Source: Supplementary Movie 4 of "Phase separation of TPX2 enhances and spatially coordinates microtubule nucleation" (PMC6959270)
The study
The authors use purified proteins and Xenopus egg cytosol to ask how TPX2, a microtubule-associated protein needed for branching microtubule nucleation, works with tubulin, the microtubule building block.

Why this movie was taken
To watch both proteins live on one pre-existing microtubule. There are no cells; this is an in vitro assay with purified Xenopus laevis TPX2 and bovine tubulin. A GMPCPP-stabilised microtubule is attached to the coverslip bottom of a well and imaged by TIRF. Time 00:00 is when TPX2 is added to the well, bringing the salt to 0.1 M KCl. Four panels, left to right: microtubule (Alexa568, red), GFP-TPX2 (green), soluble Cy5-labelled tubulin (magenta), merge. Contrast is optimised, so dim signal and background noise can look strong. The printed clock (min:sec) runs from 00:00 to 04:56 over 75 frames, about 4 s per frame. Scale bar 2 µm.

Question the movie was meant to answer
Where and when do TPX2 and soluble tubulin appear relative to the microtubule, and how does the distribution of each signal change over time?

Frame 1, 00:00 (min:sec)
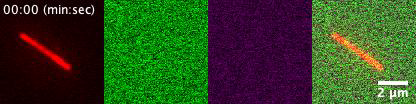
The system is a minimal version of the first step in branching microtubule nucleation, in which an existing microtubule serves as the platform for new ones. In spindles, TPX2 binds along microtubules and, with augmin and the γ-tubulin ring complex, helps new microtubules start from their sides. Here those partners are absent, leaving three components: a microtubule locked by GMPCPP, which hydrolyses so slowly that the lattice should not depolymerise during the five minutes, GFP-TPX2, and soluble Cy5-tubulin dimers. The experiment asks whether TPX2 gathers on the lattice, whether it brings soluble tubulin with it, and whether either protein stays evenly spread or redistributes. Salt matters because TPX2 is highly charged, so its contacts with the acidic microtubule surface and with itself are probably stronger at 0.1 M KCl than in a saltier stock.

At the moment of addition the microtubule is still effectively bare. A single straight filament about 4 µm long is evenly labelled from end to end, while neither GFP-TPX2 nor Cy5-tubulin is detectably enriched along it. Their grainy fields are mostly noise raised by the contrast setting, so the filament's mottled look in the merge is not evidence of binding. This is the baseline for judging the order of arrival.

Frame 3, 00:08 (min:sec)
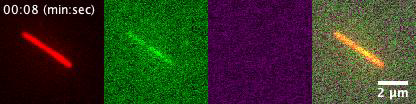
TPX2 reaches the microtubule first and coats it within seconds of addition. At 4 s the lattice still has no detectable GFP-TPX2, but by 8 s GFP-TPX2 traces nearly the whole filament, well above the surrounding solution. Binding along the length rather than only at the tips implies sites all over the lattice. The onset probably reflects mixing and diffusion to the coverslip followed by fast capture, helped by attraction between TPX2's basic regions and the acidic tubulin surface.

The coat is faint and somewhat uneven, strongest around the middle and toward the lower end. With so little signal this could be noise or patchy early binding, so it is not yet evidence that TPX2 is gathering into clusters. The darker field around the filament may be contrast rescaling rather than depletion of free TPX2.

Soluble tubulin shows no enrichment yet, so detectable TPX2 binding precedes any detectable tubulin recruitment. The microtubule itself keeps its length.

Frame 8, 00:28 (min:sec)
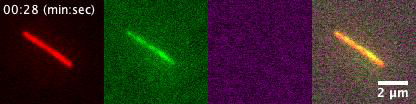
TPX2 keeps loading onto the microtubule, and its early, broken coat fills in to a nearly continuous layer. By about 12–20 s GFP-TPX2 runs along the whole lattice with few gaps, and it stands out more strongly from the surrounding solution through 28 s. Because display contrast may be rescaled, this shows enrichment relative to the solution, not a measured amount. Continuous coverage fits TPX2 binding at many sites along the lattice, with the patchiness at 8 s probably reflecting sparse binding and noise.

The coat is not perfectly even: the lower half stays somewhat brighter in several successive frames, so this bias is probably more than noise. It is still a broad gradient without separate, regularly spaced clusters; uneven binding or a slight difference in height within the TIRF field could explain it.

Soluble tubulin remains undetectable on the filament, so a visible TPX2 coat alone has not yet recruited detectable tubulin. The microtubule keeps its length.

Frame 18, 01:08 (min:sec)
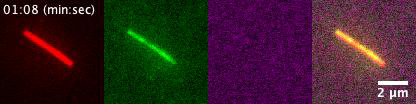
TPX2 still covers the whole microtubule and keeps loading, but its coat does not simply even out: it starts to thicken at two places. GFP-TPX2 stands out more strongly from the surrounding solution by 01:08, which fits continued binding, although rescaled contrast prevents measuring how much. From about 00:48 a broad brighter stretch holds its place about 1 µm from the upper end, and by about 01:04 the broad excess in the lower half is drawing in to a second place about 0.8 µm from that end. Single frames flicker, but these two stretches recur in the same positions, so they are probably real local accumulation. Growth at the upper place is also why the half that was fainter at 00:28 now nearly matches the other, which weakens a fixed height difference in the TIRF field as the explanation.

Local thickening with a coat still between fits a self-associating film becoming uneven, but lattice sites that bind TPX2 better would look the same at this resolution.

Cy5-tubulin is not convincing in any one frame, yet averaged over about 00:56–01:08 it is slightly above solution at these same two places and not midway between them. Tubulin may therefore begin to join as soon as TPX2 thickens locally. The microtubule keeps its length.

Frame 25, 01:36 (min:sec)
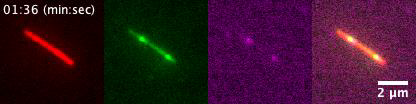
TPX2 now condenses from a thickened coat into compact clusters, and soluble tubulin gathers steeply at the same places. From about 01:12–01:20 GFP-TPX2 rises and sharpens at the two stretches that had already thickened, and by 01:28 these are distinct spots, about 2 µm apart, that hold their positions through 01:36. A fainter coat still joins them. The contrast between spots and coat is real, but display rescaling prevents telling whether TPX2 drains from the neighbouring lattice or arrives from solution.

This gradual, in-place growth favours a mobile, self-associating film over a fixed layer of single molecules. Such a film could bead up through surface tension, as liquid coatings on fibres do, although lattice defects seeding local growth would look similar. Preformed droplets landing would probably appear more abruptly.

Cy5-tubulin is only a trace at the two sites until 01:28, seen when frames are averaged. It becomes visible in single frames at 01:32, and by 01:36 its excess over solution is about four times that at 01:28. So tubulin uptake accelerates as TPX2 compacts, which fits co-condensation: dense TPX2 probably holds tubulin that a thin coat cannot. Sparser tubulin elsewhere could be undetectable. No new microtubule is visible.

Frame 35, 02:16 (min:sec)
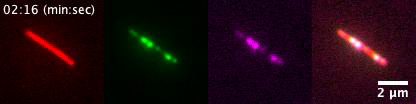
TPX2 continues to break up from a coat into clusters, and soluble tubulin accumulates wherever it condenses. The two original clusters stay nearly in place, and their Cy5-tubulin rises steadily above the solution. From about 01:56–02:04 the thin coat between and beyond them becomes beaded, with a small spot between the main pair and others toward both microtubule ends; several of these also gain faint tubulin. A film that progressively beads fits this well, though preferred lattice sites remain possible.

A new bright cluster behaves differently. GFP-TPX2 bulges beside the upper main cluster at 02:08, and by 02:12 a second spot as bright as the first touches it, about 0.4 µm away. No neighbouring cluster dims relative to the others as it appears, so this TPX2 probably arrived from solution, perhaps as a small droplet, and did not flow in along the lattice. Beading is therefore probably not the only route. TPX2 droplets do settle from solution in this study's film of TPX2 on bare glass, although later work describes TPX2 condensing on microtubules in preference to solution when both are offered [PMC10284871].

Tubulin is absent from the bulge at 02:08 but strong in the new spot at 02:12. That is a lag of one frame at most, which channels recorded one after another could produce, so this event cannot show whether TPX2 recruited the tubulin or brought it along.

The microtubule keeps its length, and no branch is visible: the tubulin is concentrated locally but not visibly polymerised.

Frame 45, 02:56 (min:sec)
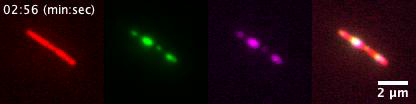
TPX2 now behaves like a liquid: neighbouring clusters coalesce at three places, and their tubulin goes with them. The touching pair on the upper half of the microtubule becomes one compact GFP-TPX2 spot by 02:24–02:28, holding a single Cy5-tubulin spot. Near the lower end, the main cluster and its small neighbour join more slowly, still distinct at 02:36 but one elongated body by 02:56. At the upper end, a faint stretch of TPX2 reaching the tip, about 0.7 µm long, draws in to one nearly round bead about 0.5 µm long by about 02:48–02:56, probably a third merger between a spot and material at the tip. Fusion followed by rounding is expected of condensates minimising their surface, and is hard to explain by molecules fixed at lattice sites, although resolution limits hide the true shapes.

The small bead between the main clusters persists, and the coat between beads fades relative to them. The four beads now sit 0.9–1.0 µm apart, but this regularity follows the mergers: at 02:16 neighbouring spots were about 0.4–0.9 µm apart. It is therefore weak evidence here for a wavelength set by surface tension, although other work describes TPX2 coats beading into regularly spaced droplets in this way [PMC10284871].

Tubulin becomes clearer in the upper-end bead and stays faint in the smallest, so it broadly follows local TPX2 amount. The microtubule keeps its length, and no branch is visible.

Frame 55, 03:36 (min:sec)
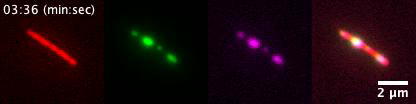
The TPX2 condensates have entered a slow phase: after the earlier beading and fusion, the same four beads hold their places along the microtubule, with no new cluster or further merger. The fused body near the lower end becomes slightly more compact by 03:36 but is still a little elongated. This fits a liquid relaxing slowly, probably held back by its viscosity and its grip on the lattice, though the change is close to the resolution limit.

The smallest bead, between the two large ones, survives without clear shrinkage. If TPX2 were moving quickly from small beads to large ones, this bead should fade. Exchange is therefore probably slow, perhaps because little film remains between beads, or supply from solution balances any loss.

Cy5-tubulin remains confined to the TPX2 beads, strongest in the two largest and weak in the smallest, as expected if condensed TPX2 holds it there. The microtubule keeps its length, and this concentrated tubulin has not visibly formed a branch.

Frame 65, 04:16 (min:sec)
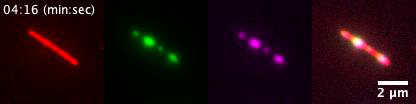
The TPX2 condensates are now close to a stable arrangement: for another 40 s the same four beads keep their places and spacing on the microtubule, with no merger, loss or new cluster. The fast events, beading and fusion, ended once neighbours in contact had joined. The remaining beads are separated by lattice with little visible TPX2, so they probably lack both contact and a film through which to exchange material.

The large lower bead is still slowly rounding. Its length along the filament stays about 0.65 µm while it broadens across the filament, so its length-to-width ratio falls from about 1.6 at 02:56 to about 1.4 by 04:16. The microtubule and the smallest bead do not broaden, so focus is an unlikely cause. This supports a viscous droplet relaxing over minutes, perhaps held back by wetting the filament, although continued uptake of TPX2 could also widen it. In this study's film of TPX2 droplets on bare glass, fused droplets likewise stay elongated for minutes.

Cy5-tubulin stays with TPX2, including faintly in the smallest bead. It sits about 0.1–0.15 µm to the same side of TPX2 at all four beads, more likely channel misalignment than separate layers. No branch is visible, and the microtubule keeps its length.

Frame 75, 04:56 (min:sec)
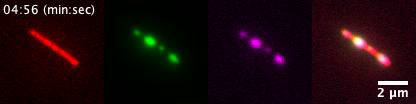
The TPX2 condensates do not visibly change over the last 40 s: the same four beads keep their places, spacing and relative sizes, and tubulin stays with them. Its dimmer signal in the smallest bead at 04:56 is within frame-to-frame flicker. The pattern has now held for about two minutes, against roughly 100 s from the first compacting clusters to the last merger, so it is at least long-lived. Whether the beads are still liquid or have gelled cannot be told without a test such as photobleaching recovery.

Taken together, TPX2 coats the lattice within seconds and thickens at two places from about 00:48. A trace of tubulin is present at those places by about 01:00, and it rises steeply at 01:32–01:36 as TPX2 compacts into beads. Tubulin thus follows the coat by the better part of a minute and builds up only where TPX2 is dense. This order supports TPX2 recruiting tubulin, probably by co-condensation. In cells, such local tubulin stores could favour nucleation of branches, but none is visible here, perhaps because conditions do not support polymerisation or because partners are missing: with purified proteins, branching is efficient only when augmin and γ-tubulin ring complex join TPX2 [PMC6959992].

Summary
TPX2 self-associates on an existing microtubule and appears to concentrate soluble tubulin there. The GMPCPP-stabilised filament keeps its length throughout, providing a fixed platform. GFP-TPX2 is detectable along the lattice by 00:08, forms a nearly continuous coat by 00:12–00:28, and from about 00:48 thickens at two places. Averaged frames show a trace of Cy5-tubulin at those places by about 01:00. TPX2 sharpens there into compact spots from 01:12 to 01:28, and tubulin rises steeply at 01:32–01:36. Beading spreads along the coat from about 01:56, and a second bright spot appears beside the upper main cluster at 02:08–02:12, probably supplied from solution. Material then coalesces at three places: on the upper half by 02:28, and near the lower end and at the upper end by about 02:56. Four beads, about 1 µm apart, remain to 04:56, the large lower one slowly rounding. Coating, beading and fusion fit a liquid-like film that breaks up into droplets, with tubulin probably co-condensing. No branch forms. In cells, such local tubulin stores could help branching nucleation.

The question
TPX2 arrives first, along nearly the whole microtubule (00:08–00:28). Soluble tubulin follows at the two places where TPX2 has thickened: as a trace by about 01:00, and clearly at 01:32–01:36, once TPX2 forms compact spots (01:28). TPX2 changes from a coat into a few beads, and tubulin builds up at those beads (02:16, 03:36, 04:56). The movie answers where and when clearly for this one microtubule. It answers how the amounts change only partly, because display contrast is rescaled and sparse tubulin in the early coat could be missed. Co-localisation after TPX2 supports recruitment but does not prove it; a control without TPX2 is needed. Other filaments would show whether the timing is typical.

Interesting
First, the four final beads sit at nearly equal spacing, but neighbouring spots were about 0.4–0.9 µm apart before they merged. The final spacing may therefore record which neighbours fused as much as a wavelength set by film thickness. Other work does describe TPX2 coats beading into regularly spaced droplets [PMC10284871]. Confidence in surface-tension spacing from this filament alone is low. Measuring spacing on many filaments at the onset of beading, while varying TPX2 concentration, would test it; preferred lattice sites should not shift.

Second, beads of unequal size coexist for about two minutes, and the smallest survives, while the large lower bead goes on rounding (length-to-width ratio about 1.6 at 02:56, 1.3 by the end). Either exchange is slow or supply balances loss; continued rounding suggests viscous droplets more than fully set gels, though uptake could also widen the bead. I am confident of the persistence but not the cause. Photobleaching single beads, or washing out free TPX2, would separate these.

Third, tubulin is detectable only where TPX2 has thickened, and it rises most steeply as TPX2 compacts. Dense TPX2 may be required to hold tubulin, or sparse tubulin on the coat may lie below detection. Confidence is low to moderate. Single-molecule Cy5-tubulin imaging with fixed display settings, and a TPX2 mutant that binds microtubules but condenses poorly, would distinguish them.

